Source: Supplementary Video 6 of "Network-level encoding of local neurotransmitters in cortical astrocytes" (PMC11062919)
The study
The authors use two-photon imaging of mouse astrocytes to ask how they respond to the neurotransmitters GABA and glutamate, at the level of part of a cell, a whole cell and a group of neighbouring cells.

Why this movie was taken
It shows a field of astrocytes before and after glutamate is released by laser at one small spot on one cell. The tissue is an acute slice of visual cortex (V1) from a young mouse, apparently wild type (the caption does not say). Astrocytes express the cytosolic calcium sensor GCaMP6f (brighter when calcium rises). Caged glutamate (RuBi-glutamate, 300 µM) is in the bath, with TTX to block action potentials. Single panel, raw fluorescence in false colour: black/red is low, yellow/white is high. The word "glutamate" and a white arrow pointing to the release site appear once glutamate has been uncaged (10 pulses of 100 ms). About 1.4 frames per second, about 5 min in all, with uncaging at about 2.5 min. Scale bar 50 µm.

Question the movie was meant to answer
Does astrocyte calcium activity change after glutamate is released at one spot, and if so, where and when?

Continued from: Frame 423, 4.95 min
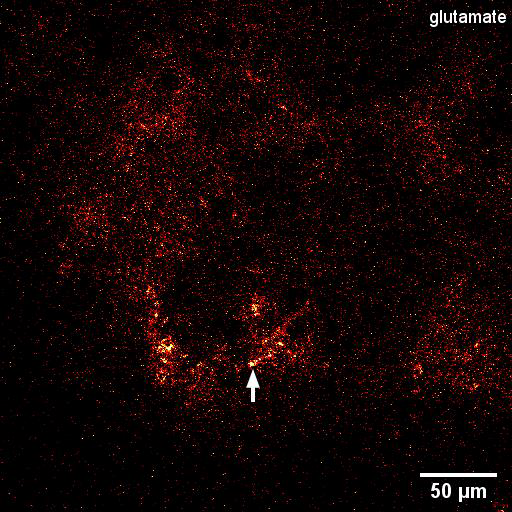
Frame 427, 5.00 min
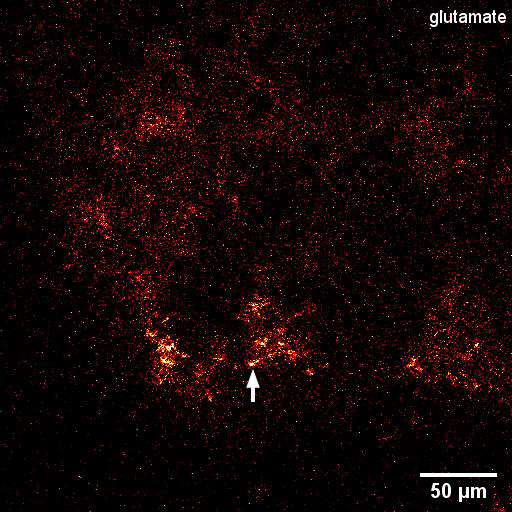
The targeted astrocyte ends the recording with several domains active together: the release-site spot is lit throughout, and a cluster about 15 µm above it strengthens from 4.98 min. The upper territory's compact cluster becomes more diffuse, while a spot at the lower right margin, nearly 40 µm from the site, lights only by 5.00 min. This scattered pattern fits separate IP3-receptor hotspots, perhaps brought nearer threshold by shared IP3, better than one spreading wave.

The left neighbour loses the point high on its strand by 4.99 min, while the strand base brightens and its main cluster stays strong. Points at its lower right margin then light, but the gap to the target stays mostly dim. The lower-right astrocyte's left margin also brightens by 5.00 min.

The movie thus supports a fast, local response to glutamate within one cell. Later activity looks more widespread than at rest, consistent with lasting network recruitment, but one field with a variable baseline cannot prove it or show that gap junctions carry it.

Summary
Cortical astrocytes signal with local calcium events, probably through IP3-receptor hotspots on internal stores plus some calcium entry, which pumps then reverse. From 0 to 2.5 min, with spikes blocked, small domains in several cells flickered independently, usually for seconds. Larger bursts also occurred, as in the left neighbour near 1.08 min, and the future release site itself fired for about 7 s near 1.96 min.

Glutamate was freed at the lower margin of one astrocyte over about 2 s from 2.50 min. A point beside the site lit within those 2 s, grew into a patch from about 2.53 min, joined the branch base by 2.62 min, was largest near 2.64 min and shrank back to a spot by 2.70 min. That spot stayed bright until about 3.5 min, flickered at roughly half its rise until 4.3 min, then was bright again from 4.35 min to the end.

Activity also moved among separate domains of the target, with many lit together at 4.35 min and a strong focus between the release site and branch base at 4.86 min. The left neighbour kept one cluster bright from about 3.7 min. At 5.00 min both cells were still active in many places, but no wave linked them.

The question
Yes: calcium activity changes after glutamate release, first at the release site and then over about 30 µm of the same cell. The frames from 2.50 to 2.75 min show this best. The patch covers about three times the area of the largest baseline event in that part of the cell, and its spot outlasts the flash at 1.96 min. In the companion recording of the same field, GABA uncaged at essentially the same place gave no such patch in the following 20 s, so laser light alone is an unlikely cause.

Later, activity rises across the field: after 3.5 min it covers two to three times the area it did at baseline, most clearly in the target and its left neighbour. That fits a slow network response lasting minutes. However, activity rises similarly late in the GABA recording, and neither movie shows the field without released transmitter. The movie answers the local part fairly clearly; it shows the network rise but not that glutamate or gap junctions caused it.

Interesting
First, the release-site domain was a hotspot before uncaging, stayed raised for a minute, halved, and returned almost two minutes after release, long after transporters should have cleared the glutamate. This could mean lingering IP3, repeated store refilling, lasting sensitization or spontaneous reuse. I am fairly sure of the pattern, less of the cause. Uncaging with mGluR or IP3-receptor block, and laser pulses without caged glutamate, would test it.

Second, the target reuses the same places: the upper territory, the route from release site to branch base, and the lower right margin. These may be fixed hotspots where stores, mitochondria or synapses cluster. I am fairly confident of the reuse. Mapping events over longer recordings, then staining for IP3 receptors and synapses, would test this.

Third, the left neighbour's cluster stays bright for over a minute from 3.7 min, whereas its wide baseline bursts ended within seconds (though one edge spot lasted about half a minute), and the tissue between the cells stays mostly dim. IP3 might pass through gap junctions without a visible calcium wave. This is a guess; deleting connexins 43 and 30 and counting neighbour events across many fields would test it.

